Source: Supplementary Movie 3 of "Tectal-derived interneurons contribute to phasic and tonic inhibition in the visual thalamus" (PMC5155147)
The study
The authors ask where the local inhibitory interneurons of the mouse visual thalamus (dorsal lateral geniculate nucleus, dLGN) come from during development, and how they act on thalamic relay neurons. They use mice carrying Gfp or cre at the Sox14 gene, which encodes a transcription factor.

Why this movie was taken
To watch Gfp-positive cells directly in living tissue, alongside fixed sections. It shows a 250 µm coronal slice containing the dLGN from a P0.5 Sox14 Gfp/+ (heterozygous) mouse, kept in culture for 16 h before imaging at 37 °C on a confocal microscope (25x objective). Single greyscale channel: bright signal is Gfp from the Sox14 locus. One image every 60 min over a 26 h period (26 frames). The view is stitched from overlapping fields; the stepped pure-black areas are outside the imaged fields. Movie 2 was taken under the same conditions. No clock, scale bar, outlines or labels are visible in the frames supplied, so the dLGN border and slice orientation are not marked.

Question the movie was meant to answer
What do the Gfp-positive cells in and around the dLGN do over about a day, in position, shape and brightness?

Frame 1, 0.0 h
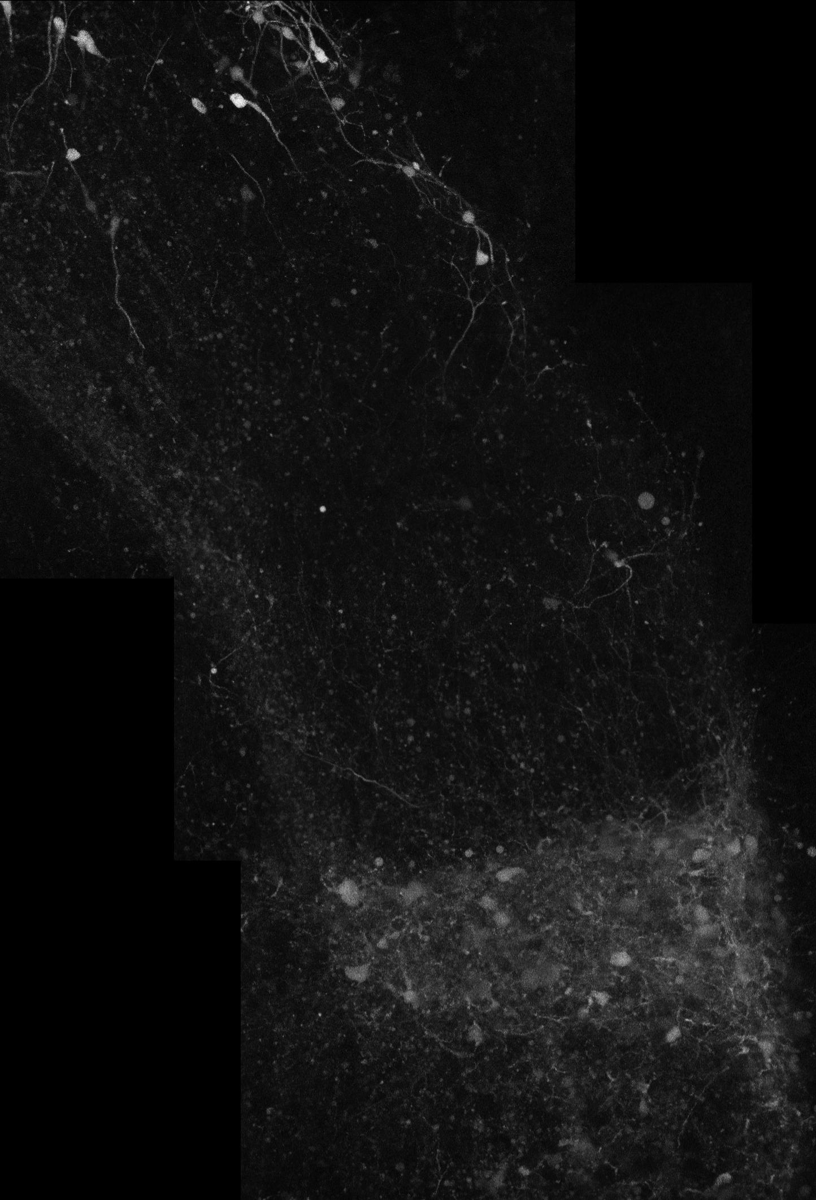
The dLGN relays retinal signals to visual cortex: excitatory relay neurons carry the signal, and a small population of local GABAergic interneurons restrains and times their firing. Those interneurons arrive from outside or mature late, and their source is the question here. Gfp from the Sox14 locus marks cells expressing this transcription factor, plus recent expressers, because Gfp is stable. From other work, rostral thalamic progenitors give rise to Sox14 neurons of the intergeniculate leaflet (IGL), while the midbrain also makes Sox14 GABAergic neurons, so entry from either side is conceivable.

At the start, two groups of Gfp-positive cells differ in organisation. The lower band holds many large somata within a dense mesh of labelled neurites, as expected of settled neurons; it is probably the IGL, with perhaps ventral LGN below. At the opposite end, scattered, brighter cells have compact somata and long, often single processes, and several line up along the outer margin of the tissue, a shape compatible with migration. The territory between, presumably the dLGN, contains very few labelled somata, mostly fine neurites and puncta, some perhaps debris from slicing.

One frame cannot separate migrating cells from neurons extending axons or dendrites; the test is whether somata move, and in which direction.

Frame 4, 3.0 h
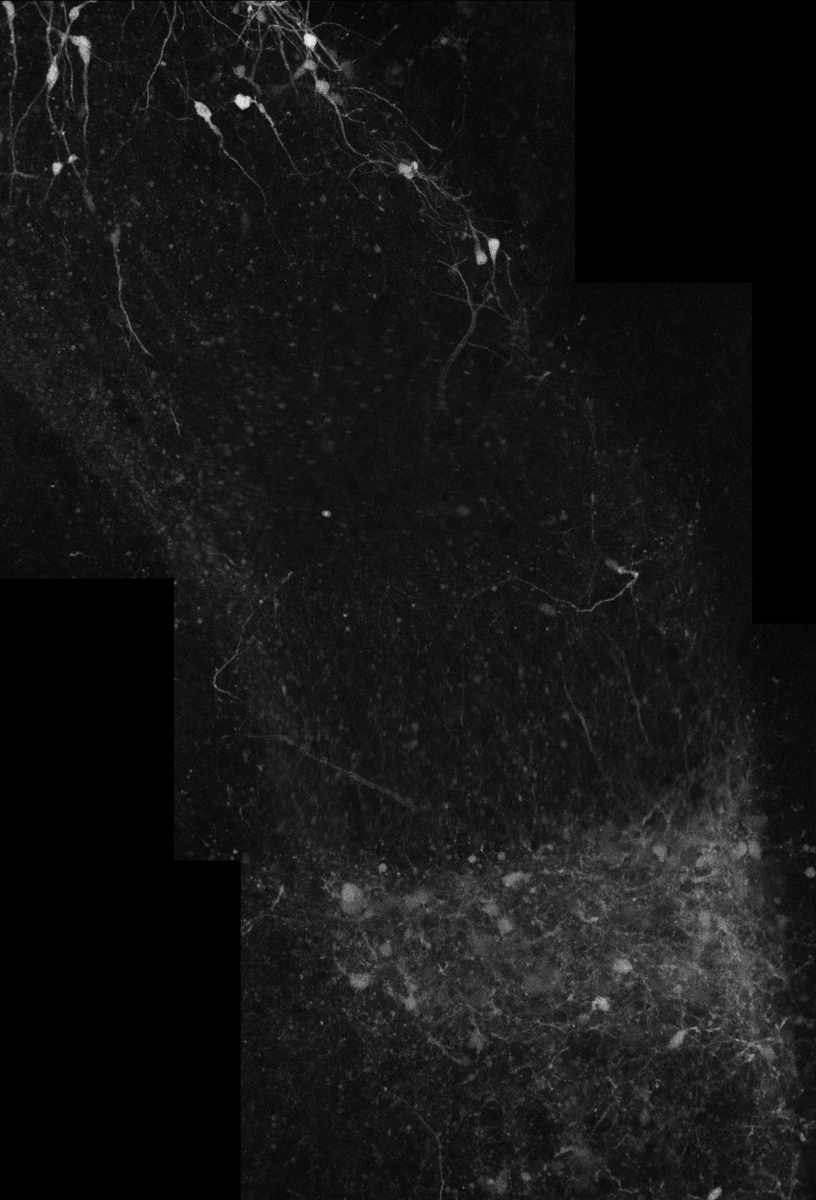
Some of the sparse Gfp-positive cells at the end opposite the probable IGL are migrating, since their somata, and not only their processes, change position. Along the outer margin, one soma barely moves in the first hour, then advances about two soma lengths to draw level with a neighbour that has hardly moved. In the inner group, away from the margin, another soma probably jumps inward about two soma lengths along a process between 1 and 2 h, then less in the next hour, though hourly sampling leaves its tracking less certain. Both head toward the presumed dLGN. In other migrating interneurons, such stop-and-go advance reflects a leading process that explores first, then actomyosin and microtubule motors pulling the nucleus forward; that probably applies here.

Not every cell travels: one soma becomes brighter behind its process but hardly moves, and an elongated neighbour rounds up, perhaps pausing or under stress.

The lower-band somata keep their arrangement apart from slight shared drift, while neurites around them remodel, supporting a settled population. No cell visibly leaves that band for the dLGN.

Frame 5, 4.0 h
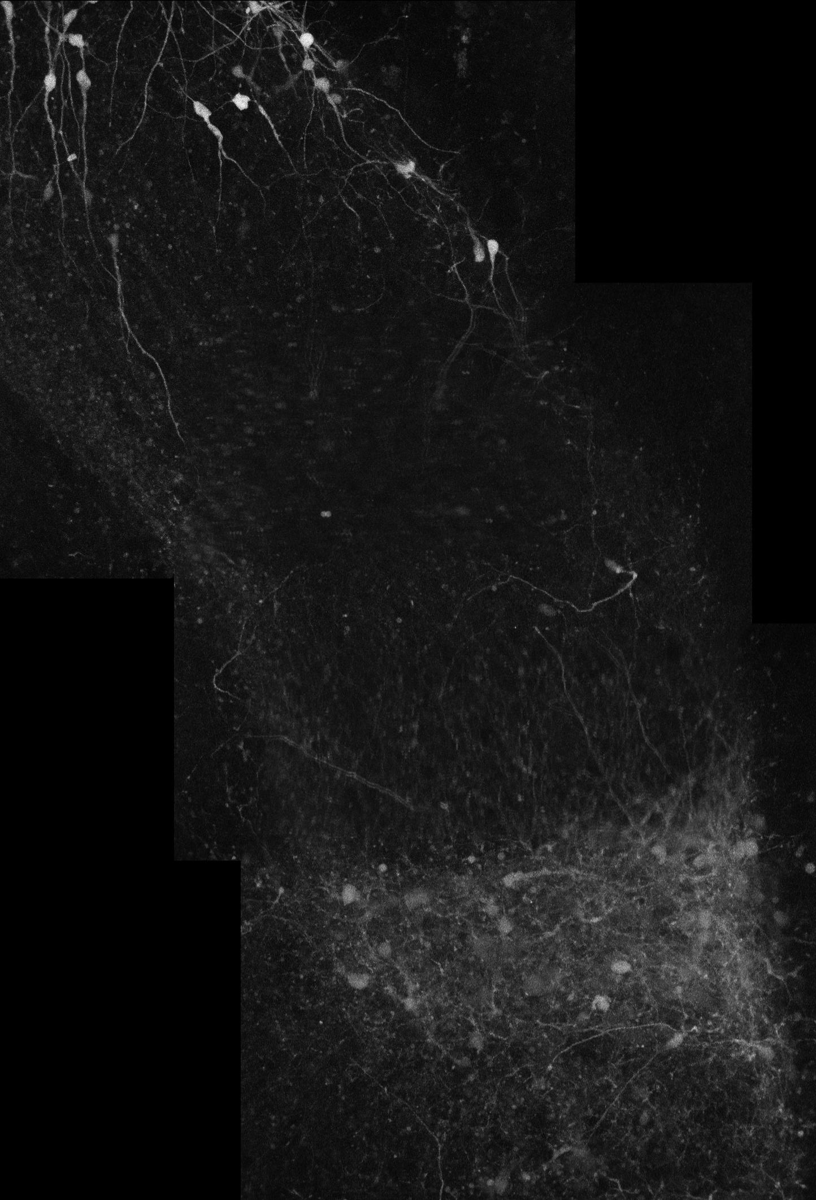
Within the probable IGL, the settled neurons keep their somata in place while their arbors become more visible. One soma near the band's lower edge now carries a long curved process ending in a small bulb, perhaps a growth cone, and another near its upper edge shows a thick process. Rapid outgrowth is possible, but fine neurites appear more clearly across the whole slice at once, so a small focus shift may have revealed some of them.

Among the sparse cells at the opposite end, the two neighbours on the outer margin pause after the earlier advance. An inner cell gains a bright swelling just ahead of its soma, and its process now visibly forks; this may be cytoplasm entering the leading process before the nucleus follows, or a second cell close behind. In the nearby inner group, one soma probably steps about two soma lengths along a process toward the presumed dLGN, though crowding makes its identity uncertain. The long process deeper in looks continuous with a segment faintly visible earlier, so its apparent lengthening is not clear growth.

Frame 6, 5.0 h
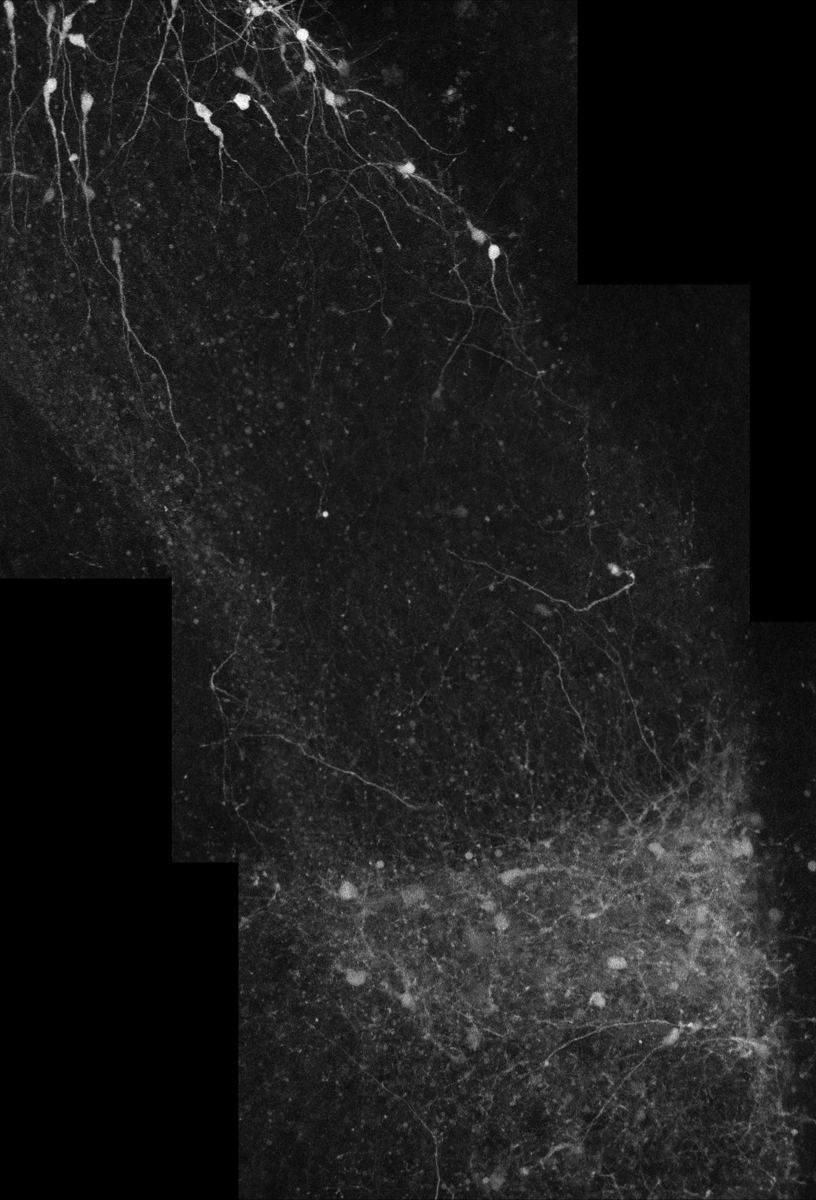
Migration continues among the sparse Gfp-positive cells, but individual cells advance, pause or reverse independently. In the group farthest from the outer margin, one soma steps about one to two soma lengths along its process toward the presumed dLGN, while its close neighbour barely moves. Near the marginal group, another soma probably advances about one soma length. On the margin itself, the dimmer of the paired somata, the one that held still while its partner caught up, now lies about a soma length farther back, while its brighter partner and the cell behind them hold position. This is a retreat, so an advancing neighbour does not carry a cell forward with it; such reversals are known in other migrating interneurons.

The deeper cell's process is visible farther into the presumed dLGN, perhaps by growth, but the whole field, empty background included, is recorded about a third brighter here, and the previous frame was doubled by movement.

In the probable IGL, somata share only a slight drift, and the bulb on the curved process moves with them, giving no support for the rapid outgrowth considered earlier. Beside the lower-edge cell, however, a bright swelling with a dimmer body behind it now sits on a short process, perhaps a second soma coming into view.

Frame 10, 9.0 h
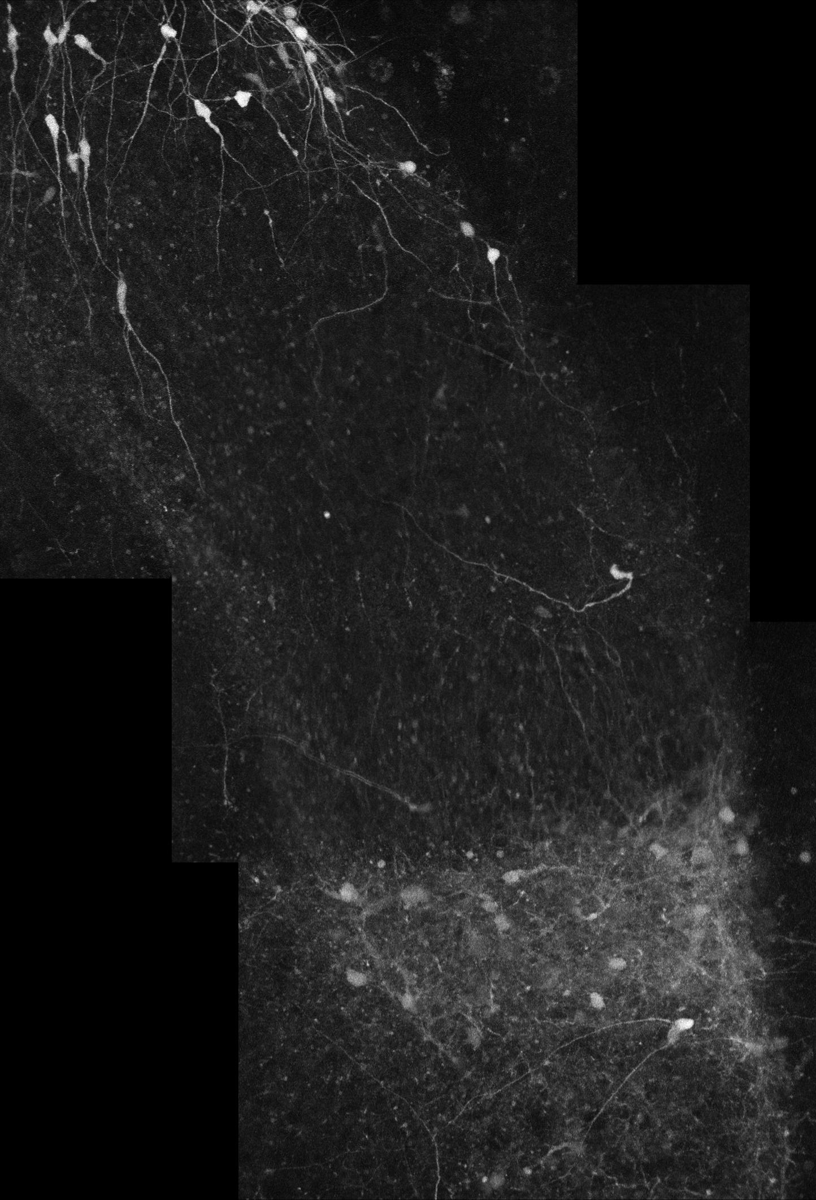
Several Gfp-positive cells now make sustained advances toward the presumed dLGN from the end opposite the probable IGL, strengthening the case for migration into it. In the inner group, two somata each move two or more soma lengths along their processes, and another emerges from beyond the imaged edge. A third, dim soma does the opposite, backing up about two soma lengths between 6 and 9 h, so traffic is not one-way.

The deeper cell resolves most of a step cycle: its soma rounds and stalls from about 6 to 7 h, then elongates and moves forward, while its leading tip barely advances. The soma thus closes on a fixed process, as expected if nuclear translocation and tip growth alternate. At 9 h it is still elongated, just behind a fork, where it may select a branch. On the margin, the dim cell drifts slightly farther back and its neighbours wait.

A bulb-tipped neurite lengthens quickly inside the presumed dLGN between 5 and 7 h, probably led by a growth cone. It nears the tip of a process that a cell far inside is growing back toward the incoming cells; from 8 h its bulb is lost.

Most probable IGL somata stay put, but beside the lower-edge cell a second, brighter soma takes shape through a narrow neck and overlaps its dimmer neighbour by 9 h. It is probably a cell moving within the band rather than one neuron brightening.

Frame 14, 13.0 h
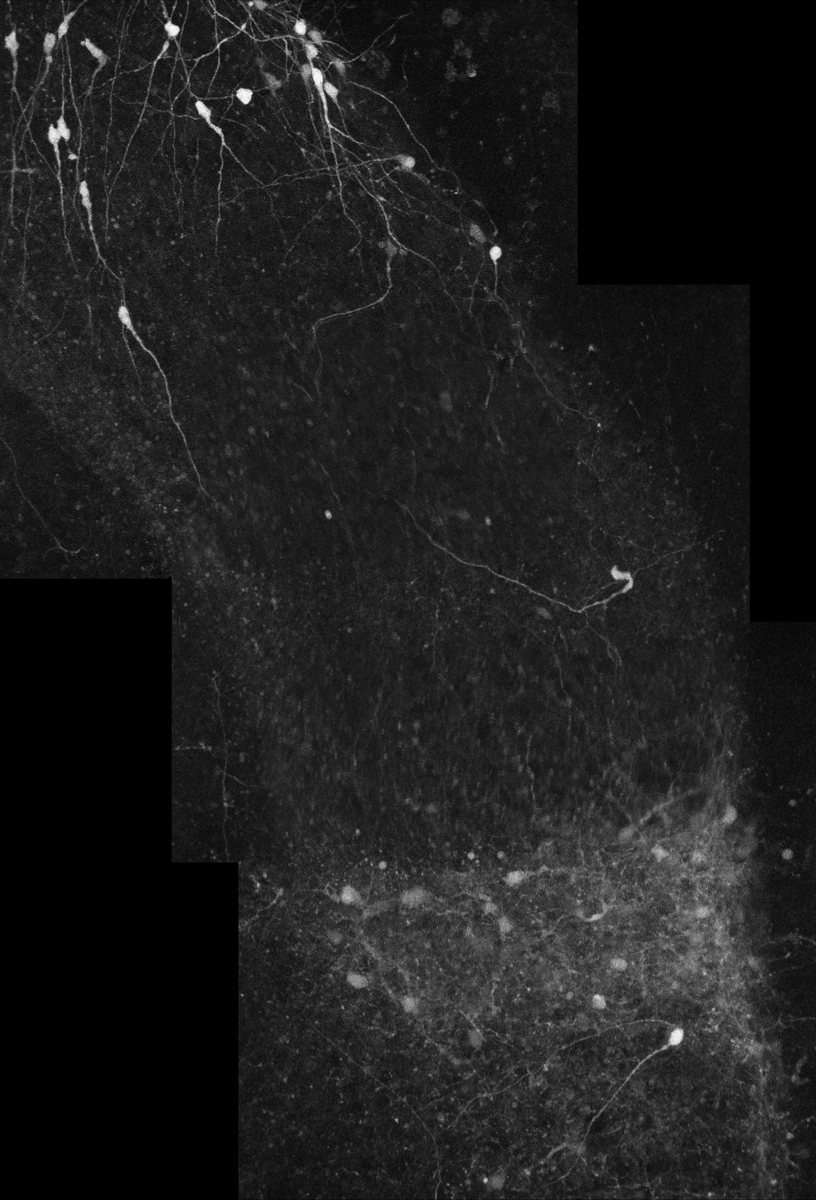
Migration continues in the inner group, but two neighbours part ways. One soma advances about two soma lengths toward the presumed dLGN, fastest between 9 and 11 h, along a labelled path reaching the deeper cell, perhaps using it as a substrate. Its companion keeps backing up, more than a soma length and mostly from 11 to 12 h, until it lies against a third soma at 12 to 13 h, so being close together does not commit cells to one direction.

The deeper soma finishes its step, moving about one more soma length and rounding at its fork by 10 h, then waits. Its longer branch grows brighter and thicker near the soma while the side branch fades, suggesting branch selection before the next nuclear step. In the crowded marginal group, another soma probably jumps inward between 11 and 12 h, while the outer pair stays put.

The neurite that had carried a bulb inside the presumed dLGN shows only its shaft, meeting the far cell's process, so whether its tip paused or grew on is not visible. Most probable IGL somata remain fixed; the bright lower soma slides about one soma length onto its dimmer neighbour's place by 12 h, and only one soma is then seen. It moves away from the dLGN, offering no sign of entry from there.

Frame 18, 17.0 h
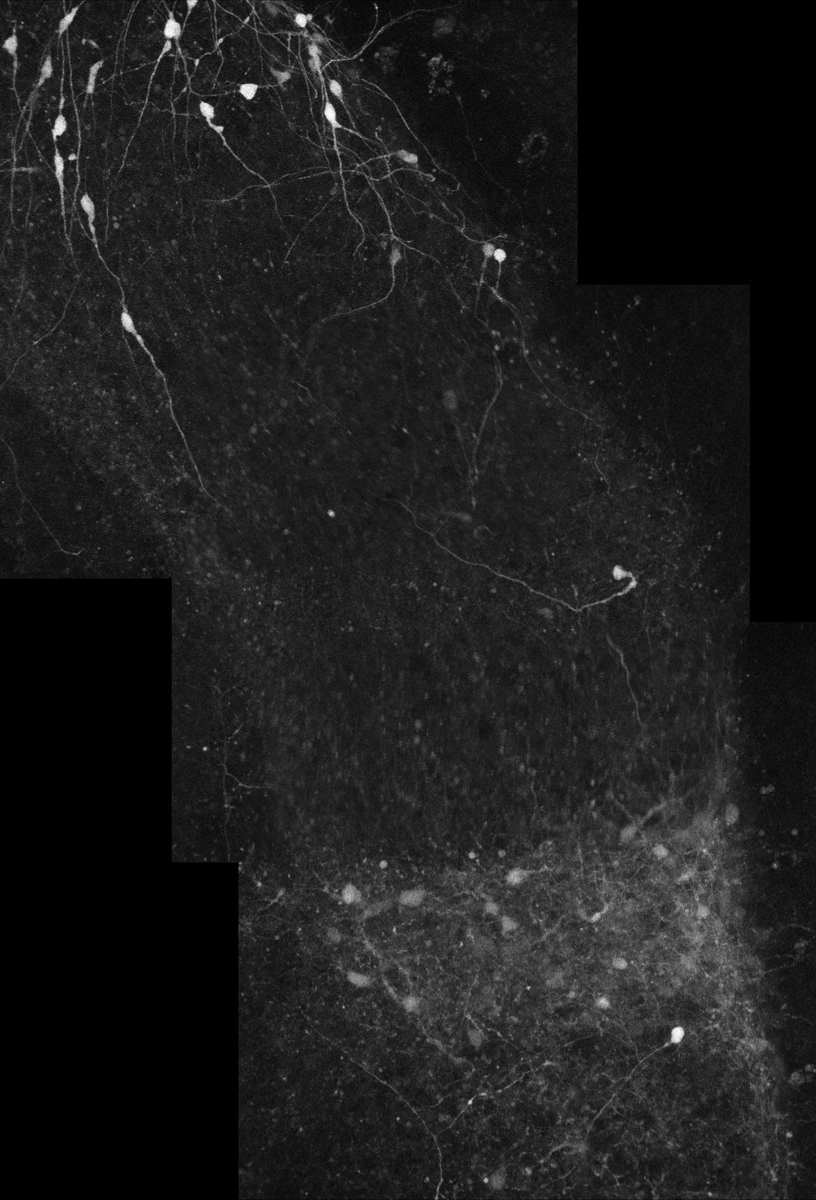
Migrating cells are now visibly choosing routes. One inward-facing Gfp-positive cell near the marginal group loses the straighter of its two leading branches between 13 and 14 h, keeping the oblique one, while a swelling forms at the branch point. This fits selection by retraction, followed by cytoplasm gathering ahead of the nucleus, though its soma has barely followed.

In the inner group, a close pair separates mainly between 15 and 16 h, as one soma steps one to two lengths toward the presumed dLGN. In the crowded marginal group, another probably advances a similar distance more gradually. On the margin, the dim cell recovers its lost ground and rejoins its bright partner, so its retreat was temporary. Ahead of them, a neurite extends deeper into the presumed dLGN, probably as a leading process.

The deeper cell creeps less than a soma length with its tip nearly fixed. Probable IGL somata stay put, though the bright lower cell's upper process fades.

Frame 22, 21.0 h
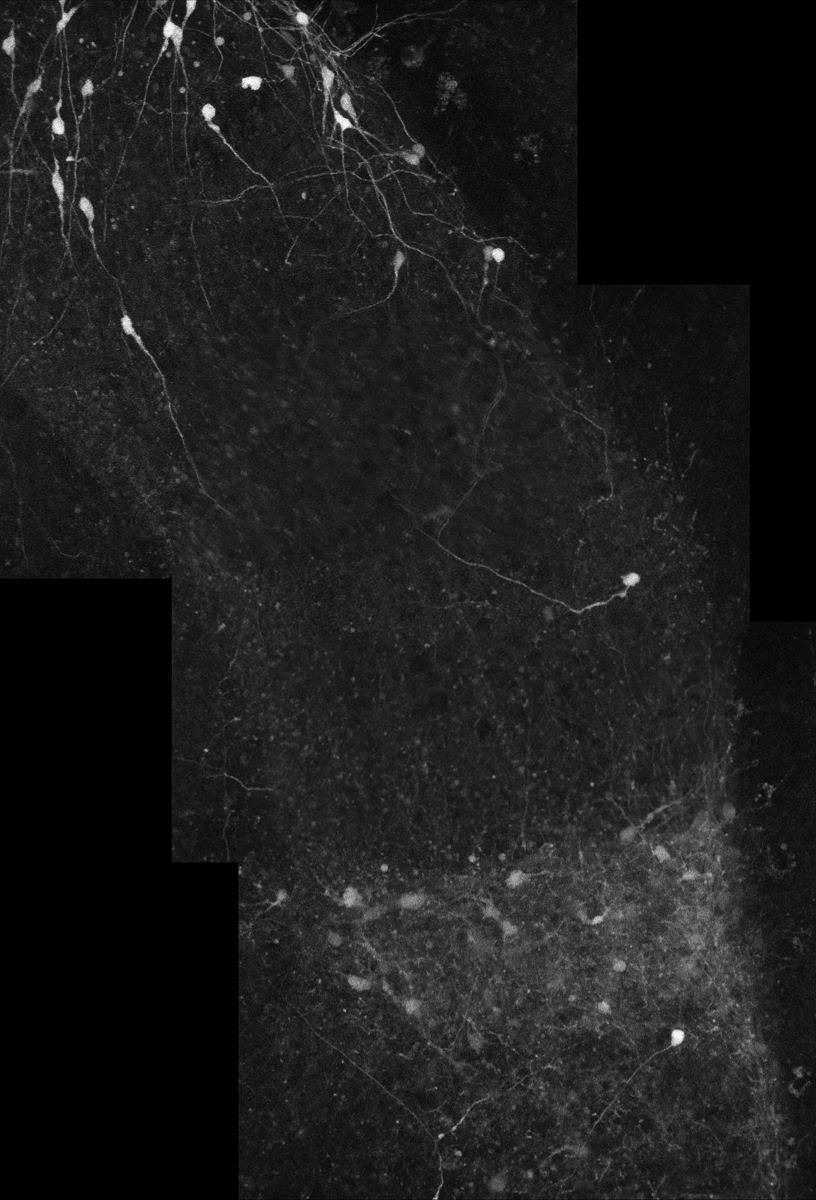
Gfp-positive cells are exploring more of the presumed dLGN with their processes, while soma movement is slow and uneven. In the crowded marginal group, somata probably shift about one soma length inward, and a second soma appears beside a marginal neighbour between 19 and 20 h; its origin is not visible, but arrival is likelier than division.

Far inside, a bright bulb holds still behind a hooked process until 20 h, then shifts about its own length by 21 h, so the hook disappears. It is probably a small soma pulled through the bend by nuclear translocation, since its process tapers away from it; a retracting neurite tip remains possible. By 21 h, a neurite from the margin reaches this cell's process, perhaps making contact.

The deeper cell and the inward-facing cell barely move, so selecting a branch does not trigger prompt nuclear advance. Probable IGL somata again stay put, still showing no entry from there.

